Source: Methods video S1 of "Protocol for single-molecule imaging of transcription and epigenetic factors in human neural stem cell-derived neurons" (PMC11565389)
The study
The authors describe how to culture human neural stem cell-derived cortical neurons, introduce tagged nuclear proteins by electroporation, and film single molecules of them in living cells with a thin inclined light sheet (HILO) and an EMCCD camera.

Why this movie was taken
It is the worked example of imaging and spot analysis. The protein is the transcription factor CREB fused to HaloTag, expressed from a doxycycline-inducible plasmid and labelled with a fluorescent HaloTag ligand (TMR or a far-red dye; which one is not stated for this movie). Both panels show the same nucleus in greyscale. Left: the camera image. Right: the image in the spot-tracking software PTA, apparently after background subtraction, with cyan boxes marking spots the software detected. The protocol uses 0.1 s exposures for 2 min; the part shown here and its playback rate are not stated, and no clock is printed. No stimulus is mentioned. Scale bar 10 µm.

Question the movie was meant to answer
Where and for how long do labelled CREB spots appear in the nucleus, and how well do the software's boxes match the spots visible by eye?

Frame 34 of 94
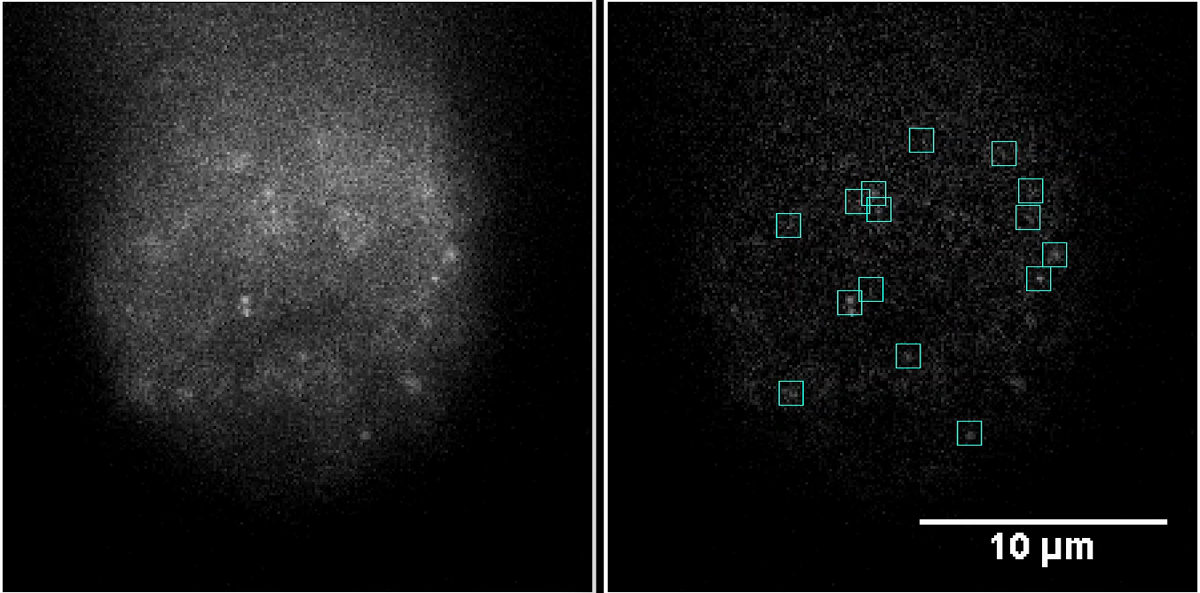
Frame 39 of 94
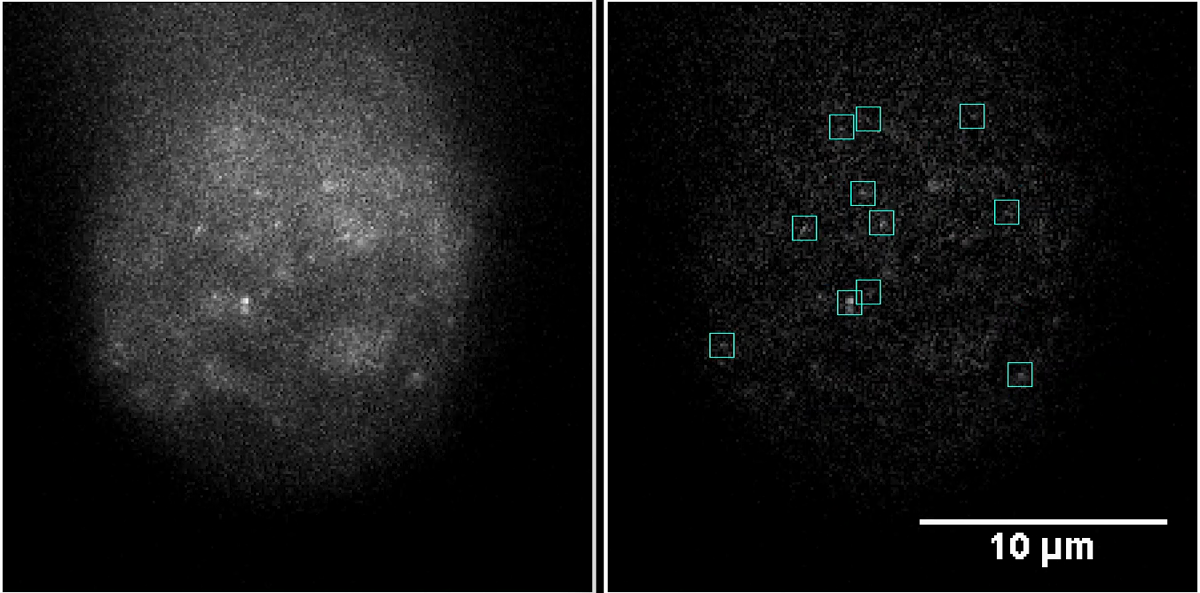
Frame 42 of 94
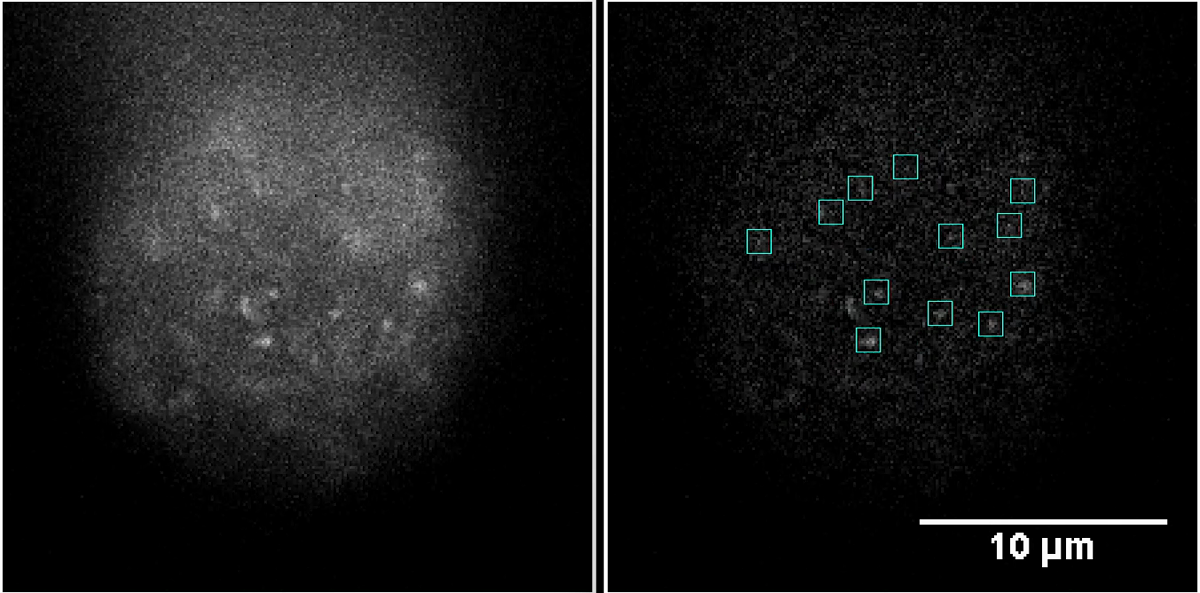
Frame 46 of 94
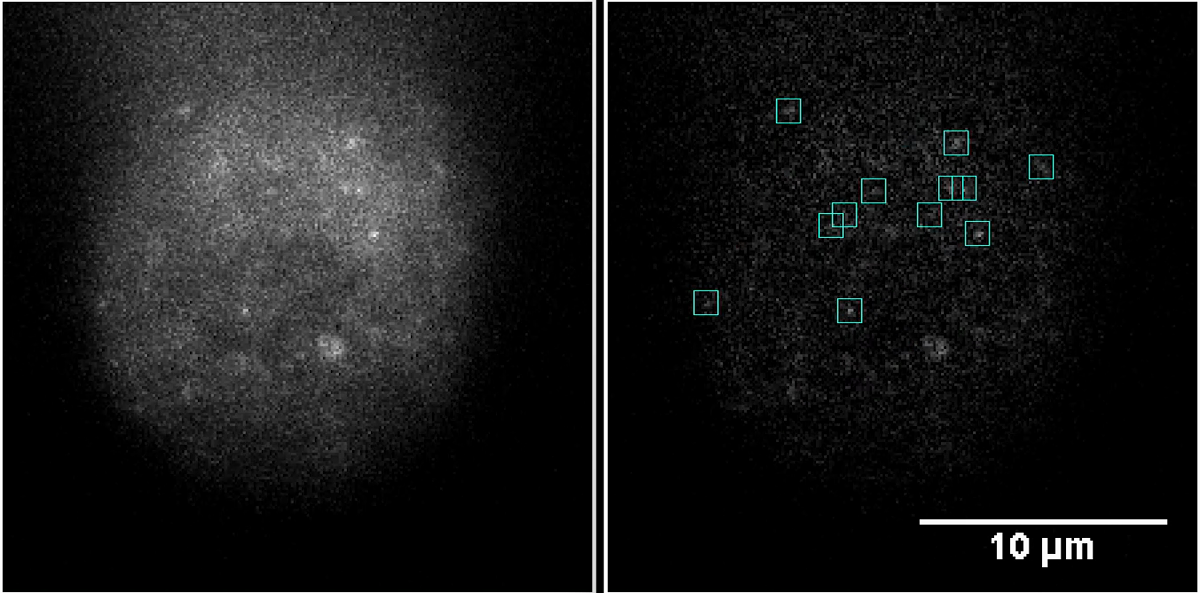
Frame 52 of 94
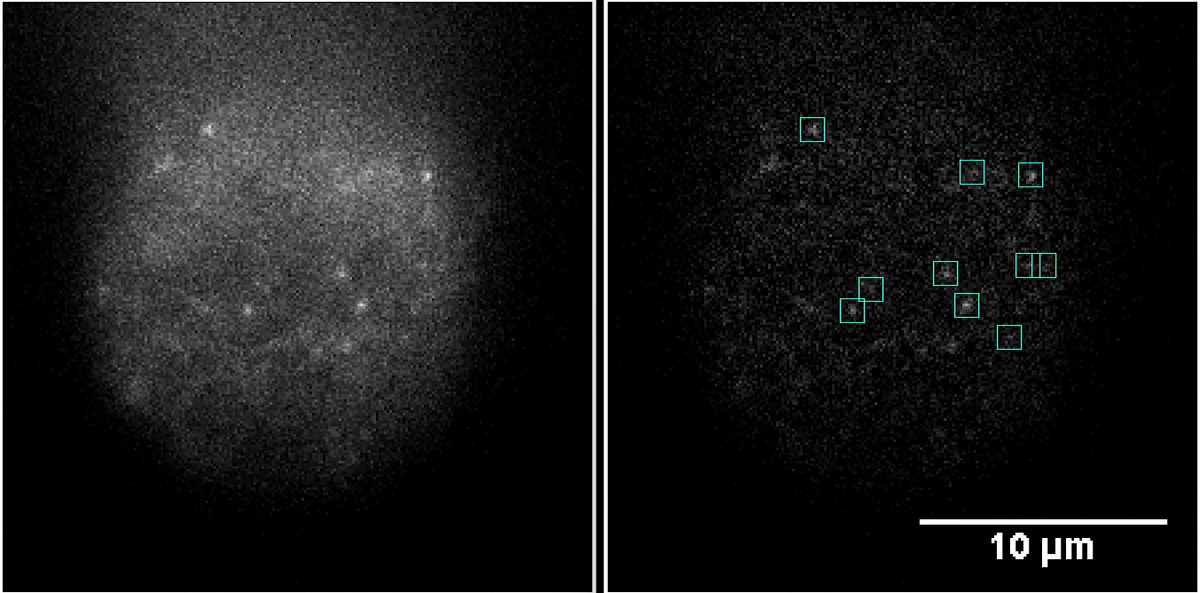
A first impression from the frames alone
An overlooked CREB hot zone about 1 µm wide is revisited through the second half of the movie with a repeating internal arrangement. Seen in frames: PTA boxes fall in one small zone at 34, 35, 51, 54, 75, 78, 79, 80, 83, 86 and 88, and a broad unboxed CREB spot lies beside or in it at 46–48. The arrangement also seems to repeat. Two points about 1 µm apart side by side appear at both 54 and 75. A point about 1.1–1.2 µm above the right-hand position appears at 79, 80 and 83. The notes treated this as a changing patch. Inference: several neighbouring CREB binding positions could share one chromatin domain or transcription hub, each filled briefly, so that no single track looks long. Some boxes enclose weak signal, so locally high mobile background drawing detections remains possible.

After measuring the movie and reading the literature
Two neighbouring CREB sites, one clearly revisited
In one living human neuron, the gene-regulating protein CREB returned to one fixed point, and less cleanly to a second about 0.9 micrometres away; its stays were longer than the tracking boxes suggest, and repeated CREB binding at set places was already known.

First, what could not be tested. This is one nucleus in one movie, with no CBP, polymerase or DNA label, no binding-dead CREB and no focus marker. Binding, a shared chromatin domain and a hub therefore remain inference.

The first reader described an overlooked zone that CREB revisits, with three positions repeating. Of the three, one holds up well, one partly, and one does not.

PTA boxes fall on two points more often than local glow predicts: 8 visits against 1.0 at the right-hand point, and 11 against 0.9 at the left-hand one, although fragmented tracks inflate both. The raw camera panel gives the firmer evidence. The right-hand point lights up at about frames 45-56, returns fully to baseline for 16 frames, and lights up again at about 73-85 within about 0.1 µm, at 6 of 6 thresholds. The left-hand point, about 0.9 µm away, has a stay at about 26-35, goes to baseline, and is occupied noisily from about 65 on; its later dips do not clearly reach baseline and its position spreads by up to 0.4 µm, so it may be two points. Controls 0.4-1 µm away stay flat after background subtraction. Diffuse glow, which does rise here late, is thus not the main cause.

The rest weakens. The upper-right third point shifts across frames 79-85. The two points are boxed together in four frames against 2.5 by chance, with spacing from 0.6 to 1.1 µm and no correlation. And the stays are not brief: boxes cover only 26 of 54 frames that I marked as stays, while the unboxed ones remain above baseline. The tracker breaks dim, slightly blurred stays into fragments.

The zone is not exceptional. Other patches collect more visits, and its density of candidate sites is at the 72nd percentile. I do not claim that those other sites are revisited: shuffled frames pass my multi-stay criterion too often.

The best account is two neighbouring binding positions near the focal plane. Blinking or focus change of one bound molecule could explain some returns, especially at the left-hand point.

The source paper says in words that CREB binds repeatedly at some nuclear locations; none of its figures opened plots this. Sugo et al. (2015) described CREB hot points, with extra spots around them and multiple CRE sites as the likely cause. Two later CREB papers could not be read. What is left as new is small: the timing of one neighbouring pair, and a caution that these tracking settings shorten dim stays.

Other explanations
(1) High mobile background drawing boxes: about 10% as main cause. For: the zone brightens relative to its surround from -3 to +14 grey levels, at the 99.7th percentile late in the movie. Against: glow at the zone is only at the 51st percentile; peaks remain after background subtraction and controls nearby are flat. Box strength there is ordinary (median z 6.6 and 6.4; all boxes 6.0), which favours neither.
(2) The same bound molecule blinking or moving in and out of focus: about 40% to account for at least some returns; overlaps the main account. For: A's late dips are incomplete and widths suggest defocus. Against: B's 16-frame gap at baseline is long for a blink, though the frame interval is unknown.
(3) A shared hub with coordinated filling: about 7%. For: both points appear only after about frame 25. Against: r=-0.05 between A and B and co-boxing at chance.
(4) Chance scatter: under 3% for B, under 10% for A as a single fixed point (permutation tests; both points were chosen after looking). Likely for the third point, unless it is one moving spot.

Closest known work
Nearest opened: PMC4454023 (Sugo et al. 2015, passages read). TMR-CREB spots lasting over 1 s reappear at restricted 'hot points', 3.0 ± 0.6 per optical section in 22 cells; the example has two hot points of 1.2 x 1.2 µm with frequent spots in surrounding sub-areas; multiple CRE sites are proposed. Same: protein, imaging approach, recurrence, scale, interpretation. Differs: not this human neuron; positions inside or beside a hot point and their on/off timing are not described in the passages read. Left as new: the finer timing at two neighbouring points in one nucleus.
PMC6705672 (Kitagawa et al. 2017): not in the open collection; known here only through a citation in PMC9090491.
Atsumi et al. (source reference 1): not found, not read, and may already show this.
PMC9090491 (opened): SRF clusters in living neurons, another factor, 5-30 µm².
PMC4381973 (abstract only): Sox2 enhancers form 3D clusters in stem cells, another factor and cell.

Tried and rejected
Came out against or uninformative:
- Frame-shuffle test of 'two or more stays': passes by chance at A and B (81%, 95%), so I withdraw the 57-site count as evidence of revisits elsewhere; the sign-flipped control (0.08% against 3.0%) only shows the sites are bright. Haze above the nucleus gives 0 of 1,258 points.
- Sites with three or more box visits: 66 against 57 scrambled, largest null 66; no clear excess.
- Nucleus-wide pairs of visits at least 10 frames apart within 0.25 µm: 434 against 219 ± 16, but inflated by fragmented tracks.
- Within-zone clustering, 66 pairs against 29, likewise inflated.
- Co-occupancy of A and B: chance. Fixed third point: rejected.
- Four separate stays at A, read by eye: reduced to two.
- Repeated frames or drift as cause: rejected.
- Frame interval: single-frame tracks are 82-89% against about 65% in Figure 7C; not settled, so durations are in frames.
- Several Gaussian fits, including the long-held site in frames 1-12 and 13-34, failed and were not used.

